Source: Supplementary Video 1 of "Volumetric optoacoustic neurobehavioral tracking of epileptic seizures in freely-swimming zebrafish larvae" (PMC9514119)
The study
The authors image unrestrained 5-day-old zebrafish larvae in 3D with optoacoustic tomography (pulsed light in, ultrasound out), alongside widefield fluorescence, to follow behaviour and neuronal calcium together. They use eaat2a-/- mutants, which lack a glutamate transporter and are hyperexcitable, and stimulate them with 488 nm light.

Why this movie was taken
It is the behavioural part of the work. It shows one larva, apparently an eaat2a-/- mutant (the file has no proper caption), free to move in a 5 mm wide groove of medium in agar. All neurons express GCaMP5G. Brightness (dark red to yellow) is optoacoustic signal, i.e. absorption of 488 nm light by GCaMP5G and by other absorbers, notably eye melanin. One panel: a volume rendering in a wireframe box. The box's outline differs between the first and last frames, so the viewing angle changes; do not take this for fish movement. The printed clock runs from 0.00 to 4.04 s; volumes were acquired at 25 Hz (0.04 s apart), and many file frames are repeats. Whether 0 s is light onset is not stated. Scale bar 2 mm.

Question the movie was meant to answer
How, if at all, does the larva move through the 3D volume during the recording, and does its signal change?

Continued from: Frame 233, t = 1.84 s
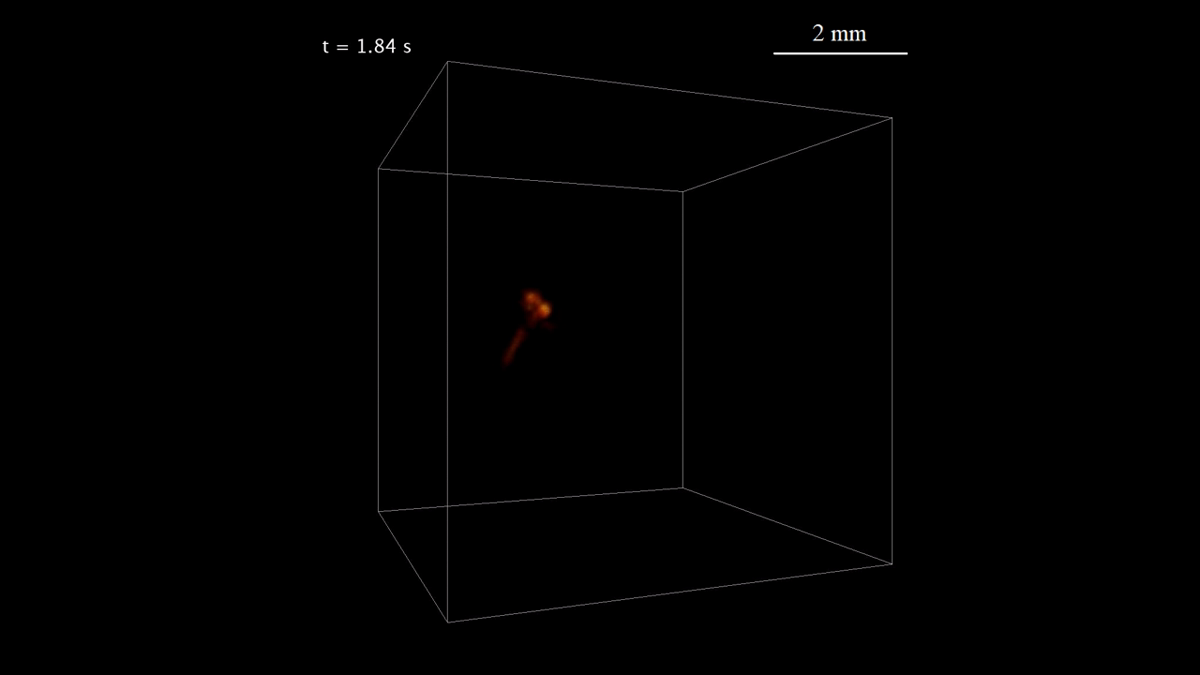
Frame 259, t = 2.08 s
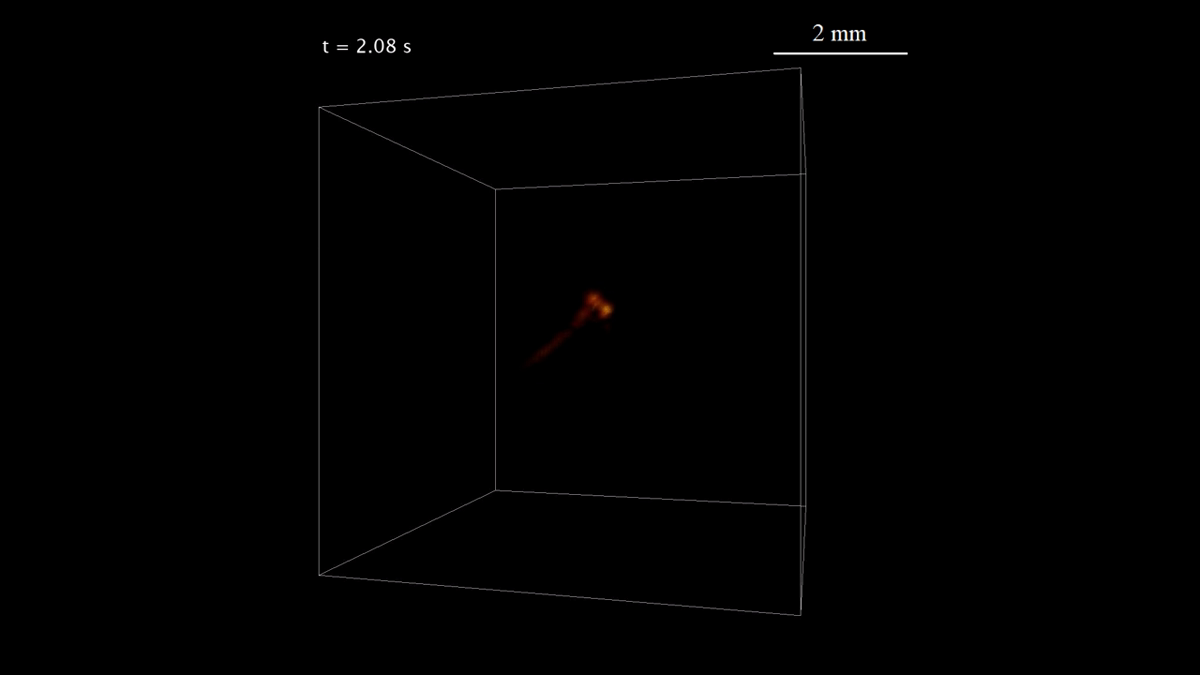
The larva makes no new swim bout, so its motor circuits have now been quiet in this sense for almost 1 s. The view is matched at 1.96 and 2.00 s, and there the eyes and trunk end keep nearly the same positions. This excludes a jerk across that sampling step but would not reveal slow turning or settling of the body. Over the whole interval the eyes and trunk end hold their heights to within about 0.1 mm while the trunk stays straight, and its lengthening to about 1.5 mm follows the turning view.

The head stays nearer the top of the box than the trunk. Whether balance reflexes should correct this is unknown, because the box's relation to gravity is not given; the fish may simply be resting against agar. Wild-type larvae also pause for this long, so post-seizure depression remains unproven.

As the body lengthens in projection, an absorber appears in line between eyes and trunk, probably hindbrain or pigmented abdominal tissue. The trunk dims gradually over the same period, so geometry is a likelier cause than falling neuronal calcium, and no calcium surge is evident.

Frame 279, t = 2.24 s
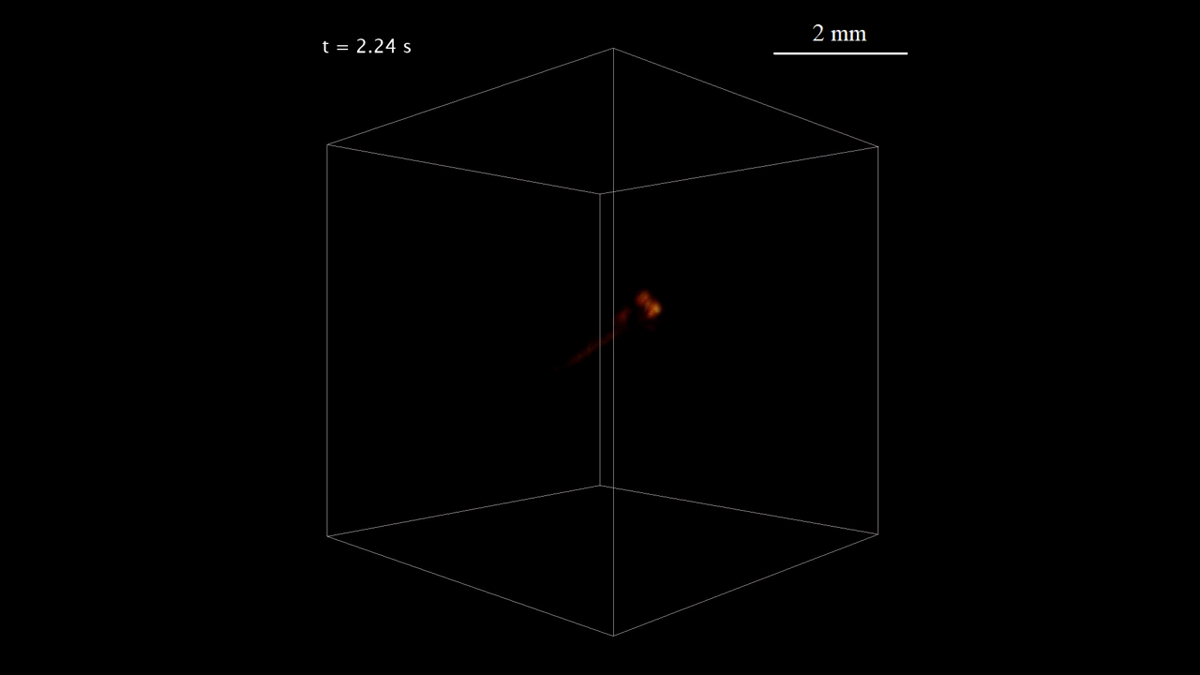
The larva stays at rest, so its motor circuits have now driven no detectable bout for about 1.1 s. Across the 0.16 s its eyes and the far end of the visible trunk keep their heights, while the whole body shifts smoothly and lengthens slightly to about 1.8 mm, as the turning view predicts. No tail bend or jerk interrupts this, so there is no sign of recurring convulsions. The pause alone still does not separate normal rest from post-seizure depression.

The more side-on view opens a dim gap between the eyes and the absorber about 0.4 mm behind them, and the trunk line leaves that absorber at a slight angle. A discrete patch fits pigment over the swim bladder or gut somewhat better than continuous brain GCaMP5G, but hindbrain remains possible. Brain signal in the gap is weak at this display range. The trunk also dims gradually as it lengthens, so geometry remains likelier than a calcium fall.

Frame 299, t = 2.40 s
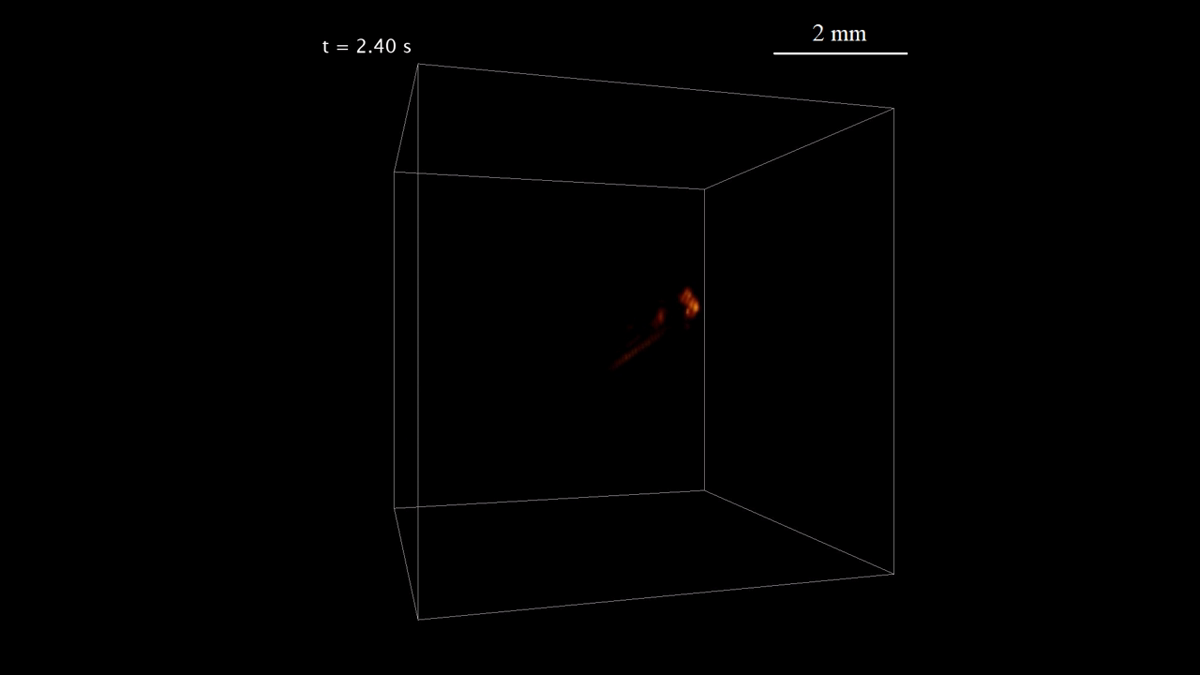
The larva makes no new swim bout, so its motor circuits have now driven none for nearly 1.3 s. Over this interval the eyes and the far end of the visible trunk keep their heights to within about 0.1 mm and the trunk stays straight, while the slight shortening of the body follows the turning view.

The view is now almost opposite to that at 1.36 s, and the layout is similar: the absorber behind the eyes lies about 0.2 mm to one side of the trunk line, with a faint second streak trailing behind it. Yet the trunk slopes more steeply away from the head than it did then, although the eyes have barely moved. The body has therefore probably turned slowly about its head since that time, too gradually for a tail beat; passive settling or drift is the likeliest cause.

One reading of the layout is spinal cord or dorsal pigment in the brighter line, with yolk or gut pigment on the other side. Hindbrain beside a ventral pigment stripe remains possible. Eye and trunk signals change little, so no neuronal calcium surge is evident, although weak activity could go undetected at this display range.

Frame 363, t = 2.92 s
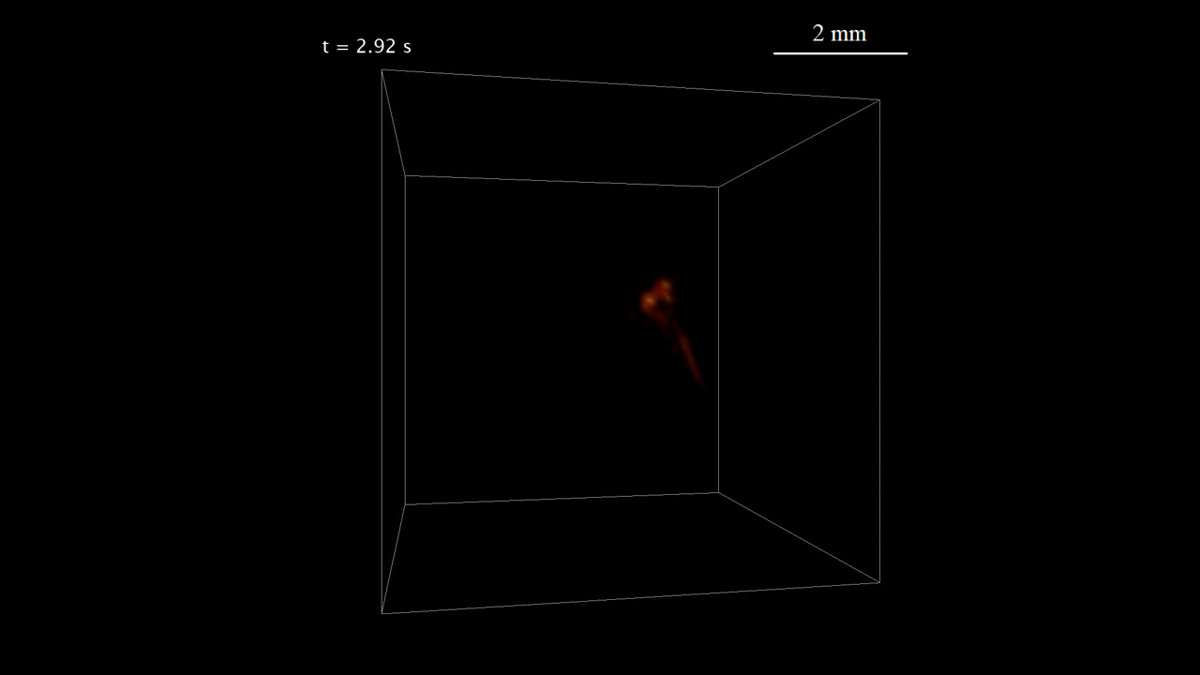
The larva makes no swim bout, now for about 1.8 s, but its body is not fixed: the trunk slowly pivots about a nearly stationary head. The eyes keep their height to about 0.1 mm and the trunk stays straight, while the trunk end moves 0.2 to 0.3 mm lower in the box, and the turning view accounts for only about 0.05 mm of that. At roughly 0.2 to 0.3 mm/s this is far slower than a tail beat, so passive settling or drift of a body held or resting at its head is likelier than muscle drive. Immobile mutants are known to sink (PMC9297858), but whether this movement follows gravity is unknown.

The view passes nearly end-on to the body and again separates two eyes, with the trunk running between them, an arrangement similar to that near 1.84 s. Midway through, the absorber behind the eyes lies clearly to one side of the trunk line, as dorsal and ventral tissues might, though which is which remains unsettled.

The trunk brightens as it foreshortens, then fades while the eyes soften, repeating the earlier pattern. Because these changes recur with viewing angle, they probably reflect projection and direction-dependent resolution rather than a wave of neuronal calcium.

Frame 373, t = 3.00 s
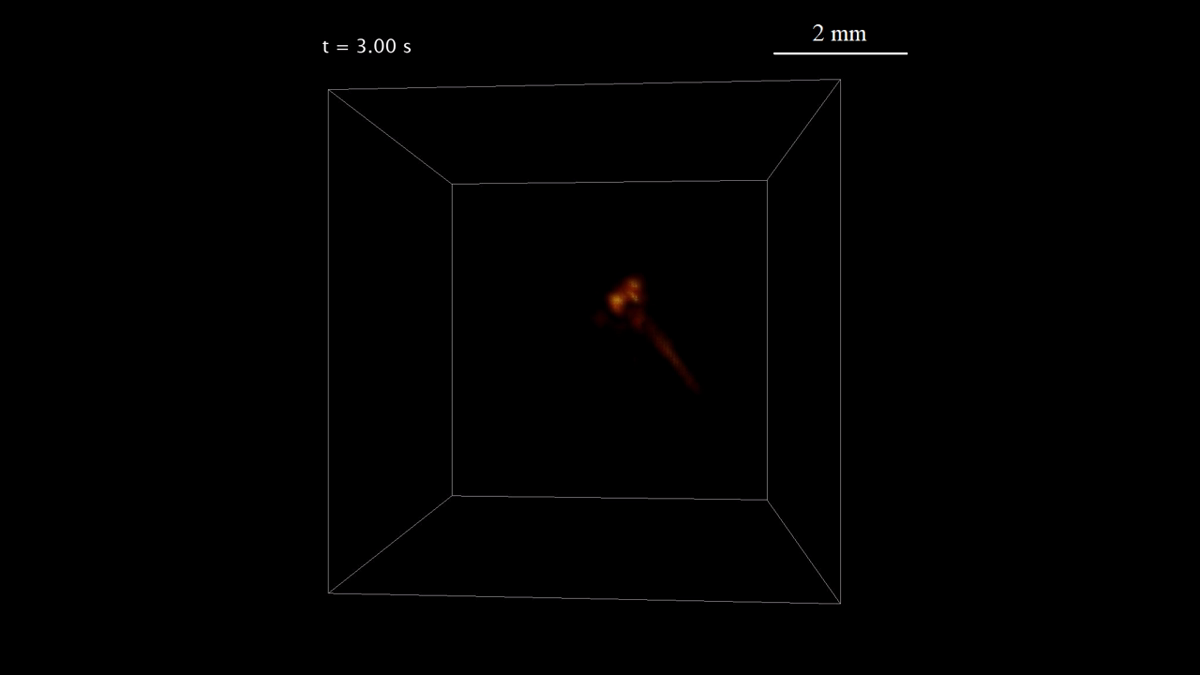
The larva makes no swim bout, so its motor circuits have now driven none for nearly 1.9 s. Its eyes hold their height and spacing, its trunk stays straight, and the visible trunk end shifts vertically by less than 0.1 mm. The sideways swing of the trunk and the lengthening of the visible body from about 1.5 to 1.8 mm follow the turning view. The slow pivot about the head is too slight to resolve over 0.08 s, so nothing here shows that it has stopped. A pause this long is still within the normal range, so it does not separate rest from post-seizure depression.

The dim absorber behind the eyes now lines up with the front of the trunk line, which fits either hindbrain or abdominal pigment. The eyes brighten slightly and the trunk does not flare. Since eye melanin does not respond to calcium, viewing geometry or variation between volumes explains this better than neuronal activity.

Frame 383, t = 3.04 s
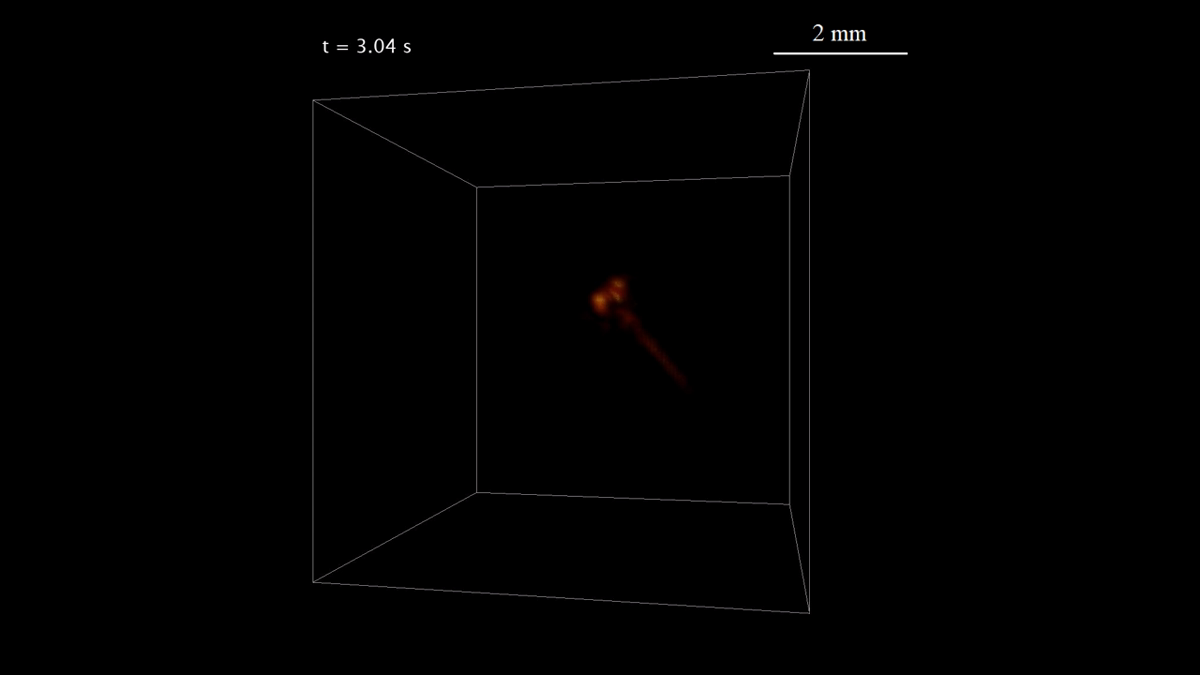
The larva stays at rest for one more sampling step, with no detectable swim bout for about 1.9 s. Its eyes and the far end of its visible trunk keep their heights to within about 0.1 mm, and the trunk stays straight; the small sideways shift goes with the turning view. A single step of 0.04 s could miss a brief twitch that returned to the same posture, but it shows no new bend, righting movement or convulsive jerk.

The eyes and trunk dim slightly together, and a faint patch beside the eyes nearly disappears. Because melanin in the eyes does not respond to calcium, this shared loss is better explained by viewing angle or variation in light and detection between volumes than by neuronal silencing. The faint patch is too weak and short-lived to assign to a tissue. A small change in spinal calcium could still be hidden within this variation.

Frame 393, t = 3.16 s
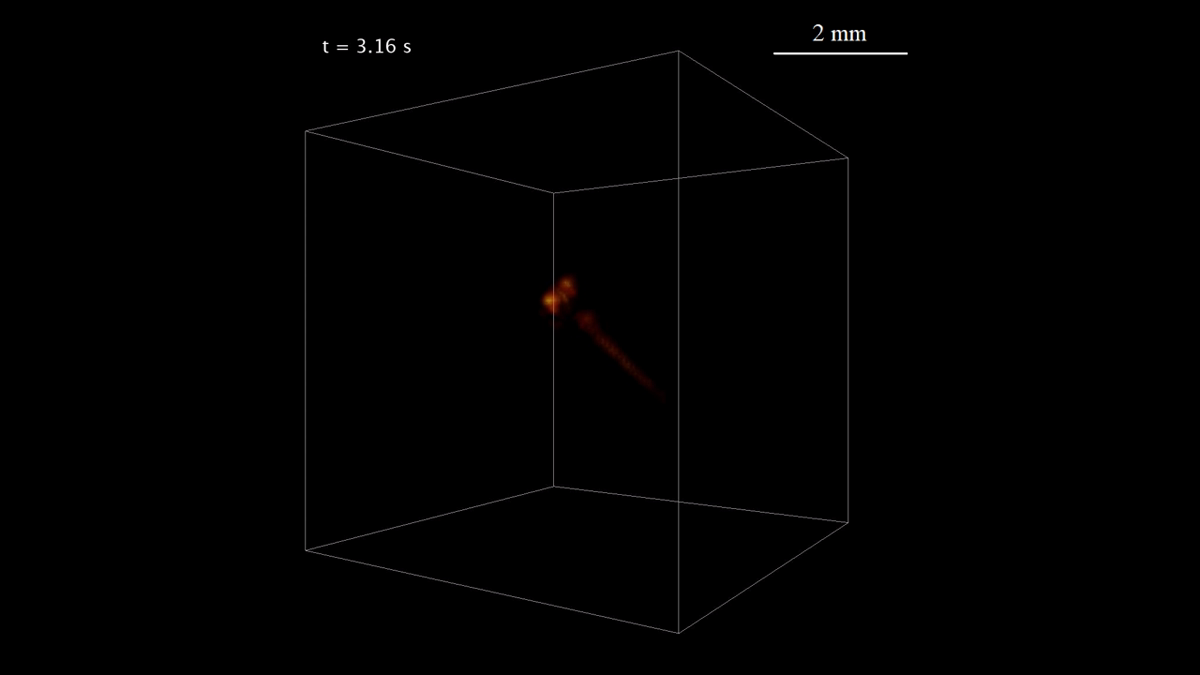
The larva makes no swim bout, so its motor circuits have now driven none for about 2 s. Its eyes hold their height and its trunk stays straight, while the visible body lengthens steadily from about 1.8 to 2.3 mm as the view turns more side-on. The visible trunk end sits 0.1 to 0.2 mm lower. In nearly the same view at 1.12 s, the eyes were at almost the same height but the trunk end was about 0.5 mm higher and the trunk sloped less steeply, so the body has pivoted slowly about its head during this long pause; the turning view alone does not explain it. This fuller length supports depth tilt as part of the reason the body looked short earlier. The pause still does not separate rest from post-seizure depression.

The dim gap between the eyes and the absorber behind them reopens, as it did near 2.24 s. Its return with the viewing angle supports a fixed anatomical separation rather than a passing drop in brain activity, but hindbrain and abdominal pigment remain possible. The trunk shows no flare suggesting a spinal calcium surge.

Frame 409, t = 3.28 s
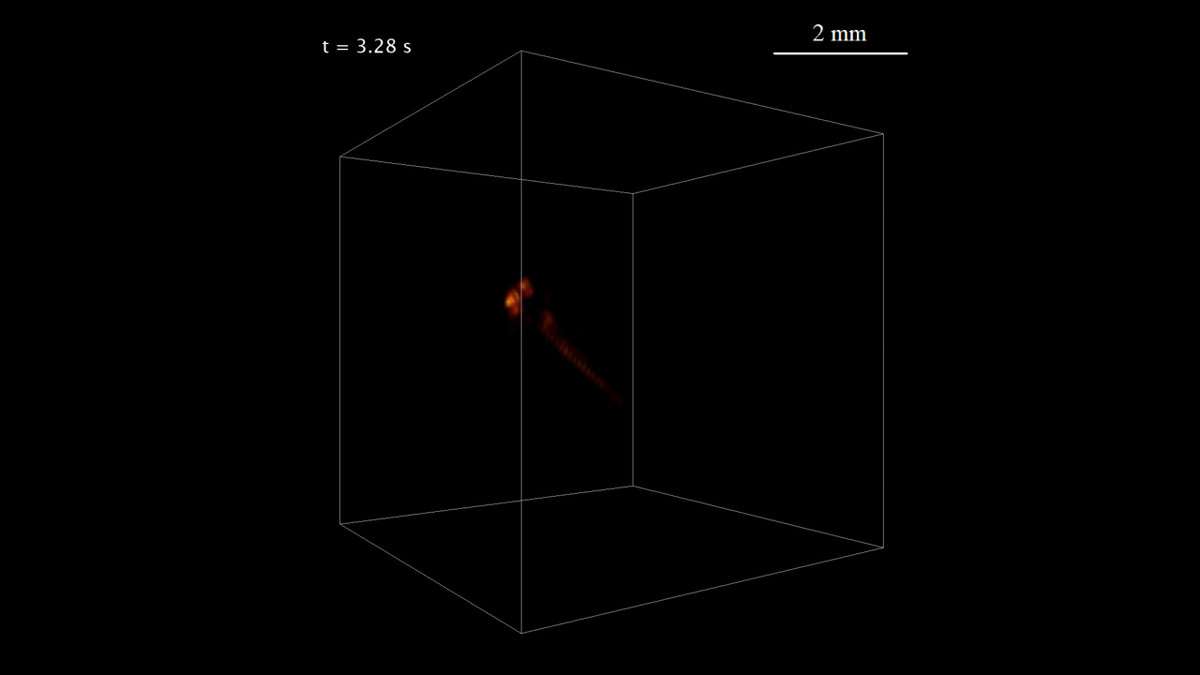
The larva stays at rest, so its motor circuits have now driven no detectable swim bout for nearly 2.2 s. Its eyes and visible trunk end hold their heights to within about 0.1 mm, and the body shifts smoothly with the turning view, without a new bend, jerk or righting movement.

The visible body has stopped lengthening at about 2.3 mm, which suggests it now lies nearly broadside to the viewer. A larva of this age is usually close to 4 mm long, so the missing part is probably the thin, weakly absorbing tail rather than tissue hidden by depth tilt.

Regular bands along the trunk look like muscle segments, but similar bands cross the eyes and change with the view, so they are more likely from sampling or rendering than from myotomes. Eye and trunk signals vary only slightly, giving no evidence of a neuronal calcium surge.

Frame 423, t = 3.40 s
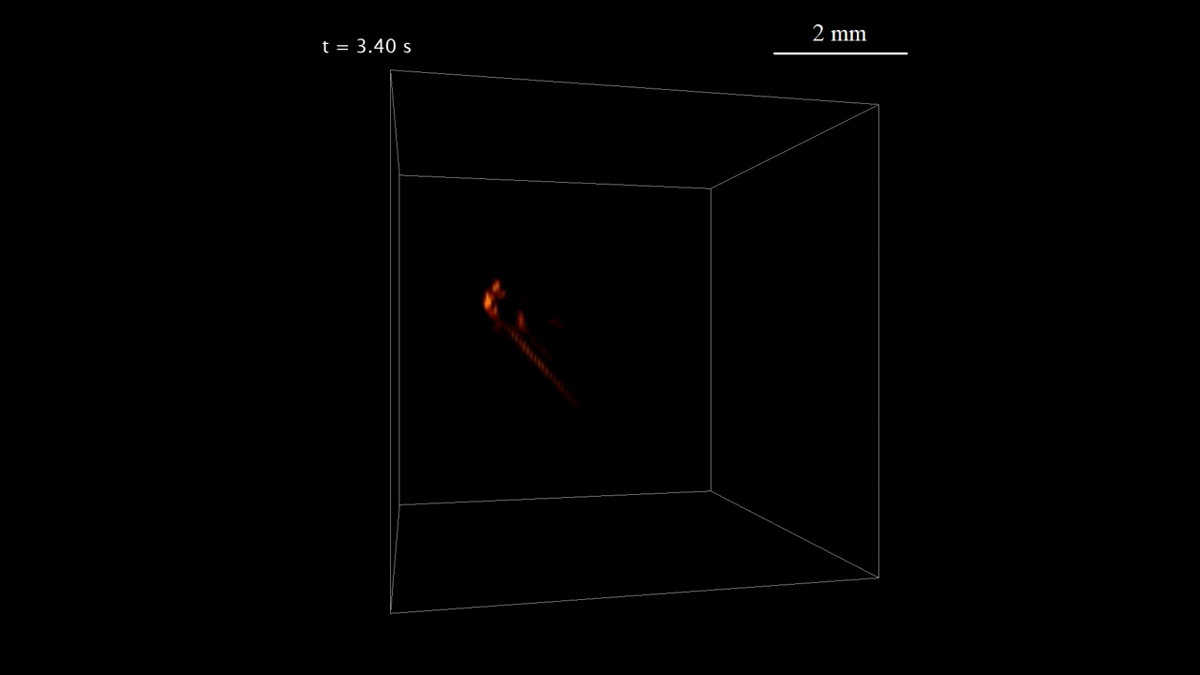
The larva makes no swim bout, so its motor circuits have now driven none for nearly 2.3 s. Its eyes hold their height to within about 0.1 mm, its trunk stays straight, and the visible trunk end drops by roughly 0.15 mm. Its visible length eases from about 2.3 to 2.1 mm as the view turns past broadside. In the same view 2 s earlier the trunk sloped about 20 degrees less while the eyes were in the same place, so the body keeps pivoting slowly about its head, probably by settling or drift.

The absorber behind the eyes separates gradually from the trunk line by about 0.2 mm, with the faint parallel streak beside it, as at 1.36 and 2.40 s. The trunk line now continues forward past the absorber almost to the eyes. Spinal cord running into hindbrain, or dorsal pigment, would do this, modestly favouring yolk or gut pigment for the absorber. A ventral pigment stripe remains possible, and the fish's orientation to gravity cannot be read from this.

The trunk looks slightly brighter and sharper, but so do the absorber and parts of the eyes, so viewing angle is likelier than rising spinal calcium.

